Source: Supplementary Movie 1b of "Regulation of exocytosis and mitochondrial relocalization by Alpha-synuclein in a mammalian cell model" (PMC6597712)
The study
The authors express human alpha-synuclein, a protein linked to Parkinson's disease, in RBL-2H3 mast cells. They use stimulated exocytosis of recycling endosomes as a stand-in for synaptic vesicle release, and compare expression levels and mutants.

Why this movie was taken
It is one of three matching TIRF movies: empty plasmid (1a), low wild-type alpha-synuclein (1b, this one; 5 µg plasmid) and high (1c; 25 µg). Live cells also carry VAMP8-pHluorin (green), a recycling-endosome reporter that is quenched at mildly acidic pH inside endosomes and fluoresces at neutral pH, such as outside the cell. Alpha-synuclein itself is not labelled. TIRF shows only a thin layer next to the coverslip. Thapsigargin (250 nM), which raises cytosolic calcium, is the stimulus; its exact time in this file is not known. NH4Cl (50 mM), which neutralises all compartments, is added 300-400 s later as a reference for total reporter. Single panel; printed clock 0 to 538 s, the last frame labelled "+ NH4Cl". Scale bar 10 µm.

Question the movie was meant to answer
In cells with low alpha-synuclein, does VAMP8-pHluorin fluorescence at the cell surface change after thapsigargin, and if so how much, where and when?

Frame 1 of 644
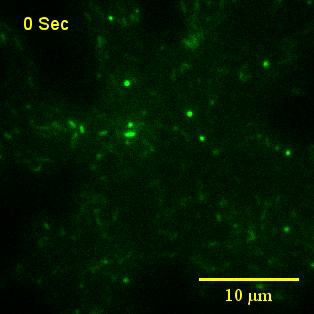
These mast cells keep most of their VAMP8-pHluorin inside recycling endosomes, where mild acidity quenches it, and the membrane against the coverslip looks close to rest. VAMP8 is a vesicle SNARE: it pairs with plasma-membrane SNAREs to drive fusion, and its pHluorin tag, facing the endosome lumen, brightens when a fusion pore opens to neutral medium. Thapsigargin blocks the SERCA pump, so calcium leaks from the endoplasmic reticulum and store-operated channels normally open, raising cytosolic calcium and promoting exocytosis. Alpha-synuclein binds curved, acidic membranes and can alter vesicle trafficking and fusion; the test is whether a low dose changes this release. It is unlabelled, so its presence here rests on the transfection.

At 0 s the cells show only a faint, uneven haze over their adherent footprint, probably reporter already in the plasma membrane plus weak endosomal signal. Against it stand a dozen or so bright puncta, and fainter short tubules and curved profiles that fit the tubulovesicular shape of recycling endosomes. The bright spots could be less acidic endosomes, surface clusters of VAMP8, or recent spontaneous fusions; one frame cannot separate these. Nearly dark areas are probably gaps between cells or membrane lifted beyond the TIRF layer. This frame is a provisional baseline, since the stimulus time is unknown.

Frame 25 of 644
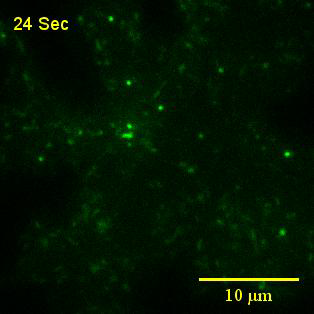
The cells are turning over individual VAMP8 carriers at the membrane while the total surface pool stays about level: there is no lasting rise in the diffuse signal over the footprint by 24 s. This looks like ongoing recycling rather than a synchronized calcium-driven release, whether or not thapsigargin is already present.

One bright punctum near the central pair vanishes between 4 and 8 s. Another appears about 3 µm away by 12 s and persists, and others appear in the upper right and at the left. Loss could mean re-acidification after endocytosis, departure from the TIRF layer or dispersal in the membrane; gain could mean fusion or a weakly acidic carrier arriving. No spreading cloud is seen, but a quick one could be missed.

The central spot and its bar-shaped neighbour stay put throughout, which makes brief fusion flashes unlikely there and favours a stable near-neutral compartment or surface cluster. The short tubules to their left keep shifting and changing shape, as mobile recycling endosomes would.

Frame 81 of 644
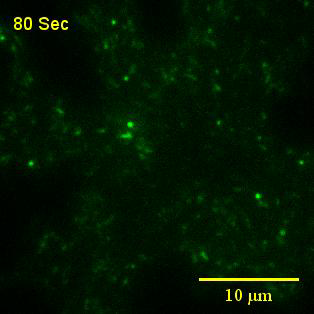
The cells are still exchanging individual VAMP8 carriers at the membrane with little net gain of surface reporter: the diffuse signal over the footprint at 80 s is within about 5% of its 24 s level. If thapsigargin is already present, it has not yet produced a visible wave of exocytosis; lag, late addition or an effect of alpha-synuclein cannot be told apart here.

The punctum that appeared near the central pair by 12 s stays bright through 36 s and is gone by 42 s, so it is longer-lived than a brief fusion flash. A new bright spot appears in the lower right between 62 and 68 s and is still compact at 80 s. That fits a weakly acidic carrier arriving or a fused patch that has not dispersed. The bright spot at the right shifts about 1.5 µm while dimming and recovering, more like a moving carrier than a fixed fusion site. A short tubule visible by 52 s beside the dark gap lingers, while the central pair remains, supporting a stable compartment or cluster.

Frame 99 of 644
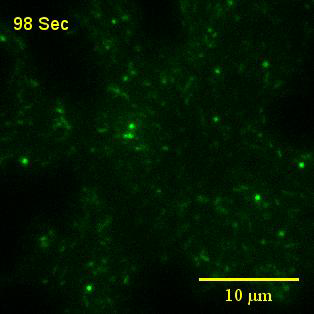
The cells keep trafficking VAMP8 carriers along the membrane without building up surface reporter: the diffuse signal over the footprint is still near its 80 s level, so there is no sign yet of a thapsigargin-driven wave.

The bright carrier at the left moves about 0.7 µm between 80 and 86 s, then stays put and compact, as if tethered or docked. A new punctum appears near the lower left between 88 and 92 s, shifts about 1 µm by 96 s, then holds. This movement favours a mobile, weakly acidic endosome over a fused patch dispersing in the membrane.

A short bar left of the central pair brightens by 84 s and is gone by 88 s, with no visible spread. Brief fusion with re-acidification is possible, but so is a visit to the TIRF layer. Below the dark gap, tubules extend into a branched cluster, and another lengthens above the central pair, probably recycling endosomes remodelling along the cytoskeleton.

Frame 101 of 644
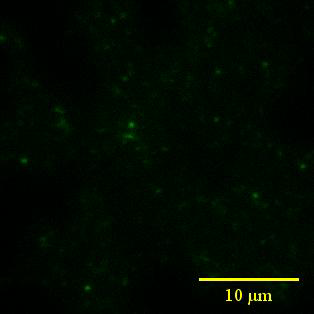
The cells have probably not lost their surface VAMP8-pHluorin here, although nearly every signal falls together to about one third within one step: the central pair, the docked-looking left carrier, the tubules and the diffuse membrane haze. Endocytosis followed by re-acidification normally takes seconds or longer and would dim carriers one by one, and a real surface loss should not spare their layout. A shared proportional loss fits light collected for only part of the exposure, as when illumination is cut; the clock also vanishes here. This could mark thapsigargin addition, but that is a guess, and brightness on either side should not be compared directly.

Relative to this lower level, most carriers keep their own brightness, and the branched tubules beside the dark gap dim in step with the rest. One compact lower-right punctum falls below detection while a similarly bright one nearer the centre remains, fitting departure or quenching of a single carrier, though it rests on one dim image. No fusion wave is visible.

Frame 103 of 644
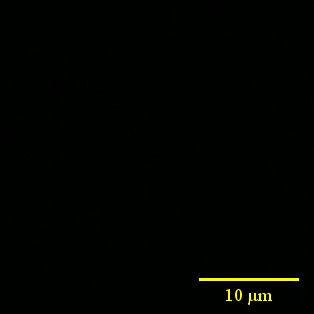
The frame gives no information about the cells: all VAMP8-pHluorin signal is gone, puncta, tubules and membrane haze alike, while the scale bar stays. No normal trafficking step would do this in two frames, since endocytosis and re-acidification dim carriers separately and should leave reporter in the plasma membrane glowing at neutral pH. Acidifying the medium could quench surface pHluorin, but no acid step is described, and every cell lifting out of the TIRF layer together is unlikely. A blank interval in the recording is the best reading, possibly a pause while thapsigargin is added, though that is a guess.

The uniform dimming in the previous note now looks like the start of this blackout, so the apparent dropout of the lower-right punctum is weak evidence of carrier behaviour. Whether exocytosis changes during the gap cannot be seen; the useful comparison is the membrane haze and surviving carriers once signal returns, against the last full-brightness frames.

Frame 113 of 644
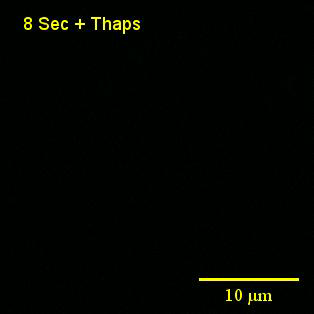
The cells now have thapsigargin, according to the label, which restarts at "0 Sec + Thaps" and has reached 8 s, but their response cannot be read because VAMP8-pHluorin is still essentially undetectable. This darkness is a recording or display gap rather than a cell state: it began before the stimulus label, and SERCA block gives no reason for surface reporter to vanish.

The restart settles an earlier doubt: the first segment was most likely unstimulated, so its carrier turnover with a level surface pool reflects resting recycling, not a delayed or alpha-synuclein-suppressed response.

In other cells, calcium leaks from the endoplasmic reticulum over tens of seconds after SERCA block, and store-operated entry follows as the store empties. At 8 s the cells are therefore probably only starting to raise cytosolic calcium, and a large exocytic wave would be early, though any fusion now would go unseen.

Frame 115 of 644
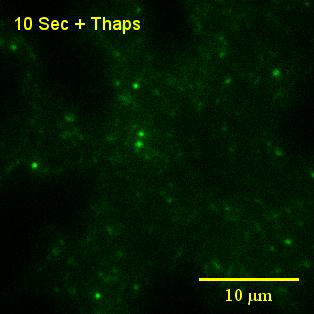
The cells were probably carrying on with resting-type recycling through the blackout: VAMP8-pHluorin returns as faint membrane haze, compact puncta and dim tubules, with no sign of a large exocytic wave by 10 s after thapsigargin. The abrupt recovery from darkness is not release, because fusion would add reporter site by site, whereas here puncta, tubules and haze reappear together within about 2 s. This supports the recording or display gap inferred earlier.

The whole field, dark gaps included, comes back displaced by about 1.3 µm, as handling of the dish would cause. With that allowed for, the central pair (about 1 µm apart), the left carrier, the lower-left punctum and the right-hand carriers keep their arrangement, so they very probably persisted. The brightest lower-right carrier is missing from its expected place, so it left, fused or was quenched unseen.

The haze is roughly 15% above its last level before the gap. Some early fusion could contribute, but so could altered focus or contact after the shift. Calcium may already be rising, but it is not measured here, so this frame serves as an early post-stimulus reference rather than proof that release has not begun.

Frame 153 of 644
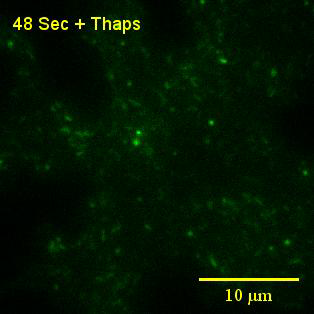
The cells still show no surface gain of VAMP8-pHluorin 48 s into thapsigargin: the membrane haze stays near its 10 s level, so any extra fusion is small, balanced by retrieval or yet to come. Calcium leak and store-operated entry are probably developing by now, but calcium is not measured, so an effect of alpha-synuclein cannot be inferred.

Individual carriers keep turning over. The left carrier, docked-looking before the gap, dims at 24 s, recovers by 28 s, then shifts and appears as two close spots at 42 s before nearly fading. This fits a mobile endosome changing depth or dividing better than a fused patch, which should spread. The punctum above the central pair fades between 24 and 36 s without a visible cloud, consistent with departure or re-acidification. Others appear, including one lasting about 4 s or more in the lower right cell area.

Tubules below the dark gap shorten, fade and regroup into a cluster, so recycling endosomes keep remodelling, while the central pair persists as a stable compartment or cluster.

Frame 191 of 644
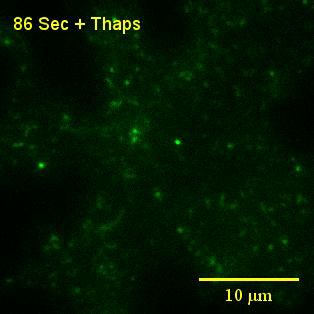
The cells still add no lasting VAMP8-pHluorin to their surface by 86 s of thapsigargin: the membrane haze stays near its 48 s level, so any release is confined to single sites or offset by retrieval.

The best fusion candidate so far is to the right of the central pair, where a faint spot flickers at 72 and 78 s and a bright one stands at nearly the same place at 80 s. That fits a docked carrier opening to neutral medium, but it stays compact through 86 s. Its VAMP8 may be held in a cluster or behind a narrow pore, or the carrier may simply have moved closer to the coverslip. Another bright punctum returns at the left, near where a dim one sat at 48–54 s.

The carrier that appears below centre by 60 s moves about 0.7 µm beyond the slow drift of the field and dims sharply between 76 and 78 s, as a mobile endosome would. A curved tubule lengthens in the lower left, while the central pair dims somewhat but persists. Two bright spots are within resting turnover, so they do not establish a calcium response.

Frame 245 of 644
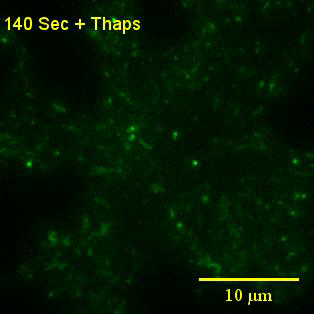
The cells remain in resting-type carrier turnover at 140 s of thapsigargin: the diffuse membrane VAMP8-pHluorin has not clearly risen since 86 s, and no fusion wave appears. By now store-operated calcium entry is probably under way, so release, if enhanced, is small or balanced by retrieval; without the empty-plasmid movie this cannot be assigned to alpha-synuclein.

The fusion candidate right of the central pair is gone from its site by 96 s without a visible patch, so it either left, was re-acidified or dispersed unseen. A bright punctum sits just above the pair at 122 s and is gone by 132 s, which fits brief fusion or a short visit to the membrane. Two others present to the right at 132 s shift about half a micron by 140 s while staying compact, as mobile carriers would. The left carrier drifts outward by 104 s while dimming, further weakening fixed docking. Recycling endosomes still remodel: a short tubule extends beside the central pair by 132 s.

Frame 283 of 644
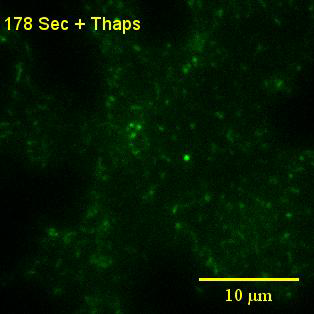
The cells may be starting a very slow surface gain: by 178 s of thapsigargin the membrane haze is about 7% above its 140 s level and roughly 9% above its 48 s level, while the cell-free background is unchanged. No wave of fusions accompanies it, so release slightly outpacing retrieval would fit, but a gradual change in focus cannot be excluded yet. Individual carriers otherwise turn over at a resting-like pace.

The central pair is less static than I suggested. A curved tubule extends beneath it from 160 s, its upper spot brightens by 164 s, and by 176–178 s that spot appears as two above a ring-like profile. This fits a tubulovesicular recycling endosome remodelling, perhaps budding carriers, rather than a fixed surface cluster.

The bright carrier to its right wanders within about 1 µm and stays compact, so its VAMP8 is probably confined in a poorly acidified endosome. The left carrier disappears between 166 and 172 s without a visible cloud. A punctum in the upper cell area at 146 s is gone from its site by 152 s, and one beside the central arc flares only around 162 s; brief fusion or movement would fit both. A diffuse patch in the upper cell area at 178 s could be dispersed reporter, but no bright precursor supports fusion.

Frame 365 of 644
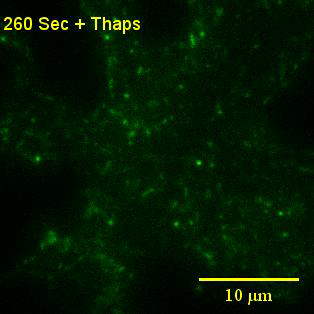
The cells hold the slightly raised VAMP8-pHluorin haze reached by 178 s, with little further change by 260 s of thapsigargin. Calcium entry, if it has developed as expected, is producing at most a slow net gain, so release remains sparse or largely balanced by retrieval.

Several bright spots open and close around the central compartment. One lights up on the compartment itself at 208–214 s. Two more flank it: the right one is bright at 218–220 s, nearly gone by 224 s, bright again at 226 s and gone by about 230 s; the left one appears at 220 s and lasts until about 230 s. Fusion with a pore that opens and recloses would fit such flicker, but so would carriers moving in and out of the TIRF layer, and none spreads into a halo. A spot returns near the left one's site by 236–246 s, perhaps a reused docking area.

The central compartment loses its ring-like form, clusters by 246 s and becomes an arc of small puncta by 260 s, supporting endosome remodelling, possibly fragmentation. The bright carrier to its right dims at 232 s, recovers, then shifts about 1 µm, as an unfused endosome would; a second carrier between them brightens from 204 s and holds nearly still for about 30 s.

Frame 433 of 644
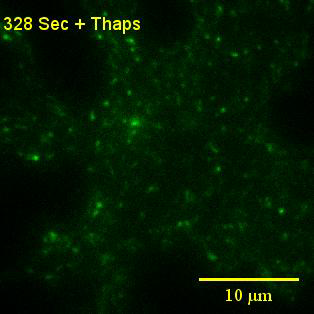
The cells give their first convincing fusion at 316 s of thapsigargin. Below and to the left of the central recycling compartment a bright VAMP8-pHluorin punctum appears within 2 s at a site that was empty at 314 s. By 320 s its centre has faded to under a third while the signal spreads as a soft halo to about 1.5 µm from the site, with the total held near its starting value; it is largely gone by 326 s. That is what a carrier does when its pore opens and its VAMP8 diffuses into the plasma membrane. A departing or re-acidifying endosome would dim without spreading. At 328 s a second soft cloud about 2 µm wide appears to the right of the compartment, where a short rod sat at 326 s, probably a tubular carrier that has just fused.

Other spots stay ambiguous: a punctum beside the compartment seen only at 314 s, and one at 272 s gone by 276 s, show no spread. The compartment's own tubules gather from 322 s into a bright cluster with a soft edge at 328 s, after shifting between bar and compact forms, which favours endosome remodelling over fusion there.

The carrier to the right is bright again by 282 s, moves about 1.3 µm and settles from 290 s at the tip of a curved tubule, probably tethered to it, before dimming by 328 s. Membrane haze edges up by about 4% from its 260 s level.

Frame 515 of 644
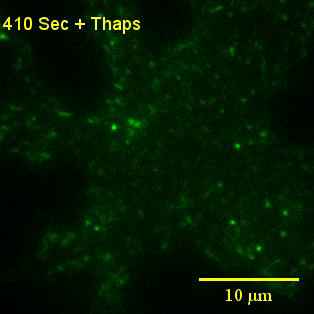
The cells have slowly added VAMP8-pHluorin to their surface: by 410 s of thapsigargin the membrane haze is about 7% above its 328 s level and a quarter above its 48 s level, while cell-free background is steady. The gain is spread over the whole footprint rather than arriving as a wave. Sparse fusions slightly exceeding retrieval would produce it; a slow focus change could contribute.

The cloud seen at 328 s flattens within 2 s and is nearly gone by 334 s, as reporter diffusing away in the membrane would be. The bright spot on the central compartment instead turns back into a bar at 330 s and branching tubules by 334 s, so it was probably the endosome reshaping. From 396 s the compartment brightens again as a compact cluster, favouring a recycling endosome that repeatedly remodels or approaches the membrane.

About 2 µm beside it, a punctum absent at 368 s appears by 384 s, blinks out around 400 s, returns by 404 s and sits roughly 0.6 µm away by 410 s without spreading. This is probably an unfused, weakly acidic carrier. A punctum near the upper cell edge, seen only around 368 s, better fits brief fusion or a short visit. The left carrier fades by 384 s, while several puncta appear at lower right by 410 s, so carrier turnover continues.

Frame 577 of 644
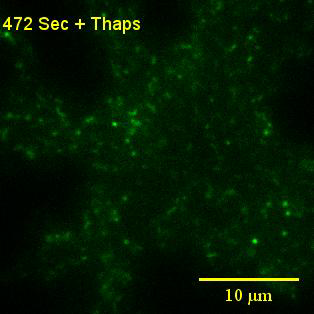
The cells keep remodelling their recycling endosomes while surface VAMP8-pHluorin creeps up: by 472 s of thapsigargin the haze is about 4% above its 410 s level, continuing the slow gain. There is no abrupt general brightening of compartments, so they still hold their acidity and NH4Cl has probably not acted yet.

The central compartment elongates at 432 s, and at 440 s a thin tubule bridges it to the punctum about 2 µm away. The bridge is gone by 442 s, leaving separate clusters and, later, a chain of puncta below. This suggests a tubular endosome extending and perhaps breaking up, though parts could simply leave the TIRF layer. The bridged punctum stays nearly still from 420 s, so it may be tethered or linked to this compartment rather than fully free, as I suggested.

A compact carrier farther right holds its place from 420 to 462 s, dims at 466 s and is almost gone at 472 s without a cloud. Fusion with fast dispersal, re-acidification or departure would all fit. New tubules beside the right-hand dark area also fit ongoing traffic.

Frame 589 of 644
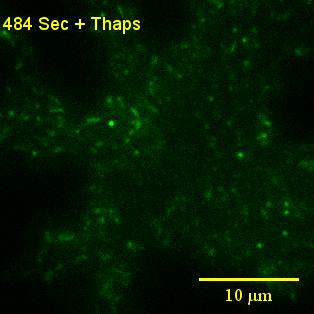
The cells show one more probable fusion and one abrupt candidate. At 474 s of thapsigargin a soft cloud about 2 µm wide appears within 2 s in the right-hand cell area, above the cluster of lower-right carriers, where only faint tubules lay. It flattens and fades over the next 8–10 s, as VAMP8 released into the plasma membrane would, although no bright punctum was caught before it. The membrane haze is only about 2% above its 472 s level, so single events like this add little each.

At 484 s, right of the central compartment, a bright punctum appears within about 2 s where only a faint spot lay at 482 s. A docked carrier opening a pore to neutral medium would look like this, but so would a carrier dropping closer to the coverslip. Its fate should help: spreading would favour fusion, while movement as a compact spot would not.

The punctum beside the central compartment moves about 0.4 µm away and brightens by 482–484 s without spreading, so it is at most loosely tethered and probably still an endosome. At lower right, a bright carrier dims sharply by 474 s with no cloud at its own site. The central compartment draws out a short tubule by 482 s. Endosomes show no general brightening, so NH4Cl has probably still not acted.

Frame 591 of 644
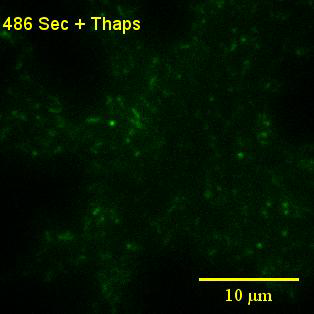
The cells have probably neither lost surface VAMP8-pHluorin nor quenched their carriers here, although puncta, tubules and membrane haze all dim together within 2 s while keeping almost the same layout. Endocytosis and re-acidification would act carrier by carrier and more slowly, and NH4Cl should do the opposite, brightening acidic endosomes. The drop resembles the one just before the first blackout, so it is more likely a recording or display change, perhaps ahead of NH4Cl addition, though that is a guess.

The fusion candidate that appeared at 484 s stays at its site and compact, with no spreading halo. Its fading matches its neighbours, so it cannot be read as reporter dispersing. A narrow pore, a tethered unfused endosome and VAMP8 held in a cluster all remain possible. The bright punctum beside the central compartment also holds its place, and the compartment keeps its short tubule, so there is no sign of a late exocytic wave.

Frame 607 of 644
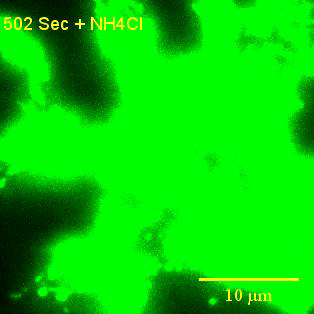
The cells now reveal the VAMP8-pHluorin they had kept hidden: NH4Cl has neutralised their acidic compartments, and at 502 s nearly the whole footprint glows beyond the display's range. Ammonia crosses membranes and binds protons inside endosomes, relieving quenching everywhere at once, so this needs no fusion. The onset is lost in a blackout still present at 500 s, so the jump's speed is not a neutralisation rate.

A large quenched pool makes lack of reporter an unlikely reason for the weak thapsigargin response. Signal rises at least tenfold; if exposure was unchanged, the slow gain in haze before it was at most about 3% of the reporter revealed here, and the true share is smaller because of saturation. Calcium entry remains unconfirmed.

The areas left dark have sharp cell-like borders, supporting gaps between cells; the branched dim patch near the lower centre is probably a narrow intercellular seam or lifted membrane. Round bright bodies at the lower margins could be ammonium-swollen compartments, blebs or shed vesicles. Individual carriers are masked, so the 484 s fusion candidate cannot be followed.

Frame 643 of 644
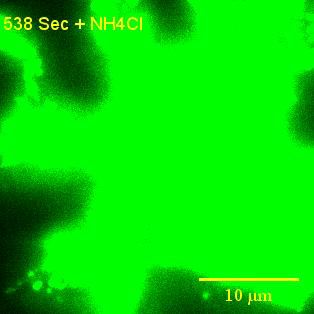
The cells finish neutralising their acidic compartments early and then hold a high VAMP8-pHluorin plateau. The branched lower-centre patch and the mottled upper-right areas, still dim at 502 s, are nearly filled by 508 s, probably as the last endosomes lose acidity, though a focus change could contribute. Because it filled, the lower-centre patch was not a cell-free seam, as I suggested; it was more likely reporter-poor or slightly lifted membrane. From then to 538 s most of the footprint stays beyond the display range, so a slow rise or fall would be hidden; only a small upper-right area slips back below it by the end, probably through bleaching or movement.

The cells do not visibly spread or retract: gap borders and the round marginal bodies shift together by about 0.8 µm, which is drift. Those bodies dim somewhat without bursting, perhaps through bleaching or defocus.

Overall, these low alpha-synuclein cells answered thapsigargin with rare visible fusions and a slow, slight rise of surface reporter, despite a large quenched pool.

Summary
These mast cells keep VAMP8-pHluorin cycling between acidic recycling endosomes, where it is quenched, and the neutral cell surface, where it fluoresces. During the first 98 s, before stimulation, individual carriers appeared, moved and vanished while the membrane haze varied by only about 10%. After a blackout, the clock restarted with thapsigargin. Signal returned by 10 s in the same arrangement, displaced by 1.3 µm, so the cells probably went on recycling unseen.

From 10 to 484 s, calcium should have risen through store leak and channel entry, but it was not measured. Carriers kept turning over and tubular endosomes kept remodelling, with no fusion wave. The haze stayed level to about 100–140 s, then crept upward. One punctum at 316 s spread into a halo as its centre faded, a convincing fusion; clouds at 328 and 474 s are probable ones. Other flashes (80, 122, 220, 484 s) stayed compact and remain ambiguous. The dimming at 486 s, like the blackouts, is a recording effect.

By 502 s NH4Cl had neutralised the endosomes, revealing a large hidden reporter pool. The footprint filled by 508 s and mostly stayed beyond the display range to 538 s.

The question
Surface VAMP8-pHluorin rose slightly and slowly. With background subtracted, the haze was 1.14, 1.16, 1.26, 1.41 and 1.46 times its pre-stimulus average at 48, 140, 260, 410 and 472 s (frames 153, 245, 365, 515, 577), ending near 1.5 at 484 s. The first step spans the blackout and field shift, so the safer figure is a gain of about 30% after 48 s. It covers the whole footprint; cell-free background stays level and the brightest puncta do not brighten, which argues against stronger illumination, though slow focus change remains possible. If exposure was unchanged, the gain is at most about 3% of the reporter NH4Cl revealed.

The matching movies differ sharply. Empty-plasmid cells (1a) change little for about 200 s, then their haze jumps near 310–330 s to about four times baseline, with many spreading fusions. High alpha-synuclein cells (1c) brighten strongly from about 60 s. This fits inhibition by low alpha-synuclein and its loss at high expression, as reported for many RBL cells (PMC9775087), but one movie per condition cannot prove the cause, and calcium was not followed.

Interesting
1. A recycling compartment near the centre repeatedly changes between spots, ring, arc, bar and tubules (178, 246–260, 328, 440 s). It may be a sorting hub budding carriers. Remodelling is fairly certain; budding is not. Rab11 or transferrin co-imaging with microtubule disruption would test it.

2. Only a few bright spots spread (316 s, probably 328 and 474 s), while many move about 1 µm yet stay compact (146–178, 384–410 s). The compact ones are probably poorly acidified endosomes; I am moderately confident. Brief acidic-medium pulses should quench exposed reporter but spare closed endosomes, and a pH-insensitive second tag would separate arrival from de-acidification. Counting spreading events in many cells would show whether alpha-synuclein lowers fusion probability.

3. Round bright bodies appear at the lower margins after NH4Cl (502–538 s). They could be ammonium-swollen endosomes, blebs or shed vesicles; confidence is low because their origin was unseen. A membrane dye with NH4Cl washout would help: swollen endosomes should shrink or dim, whereas shed vesicles should remain detached.

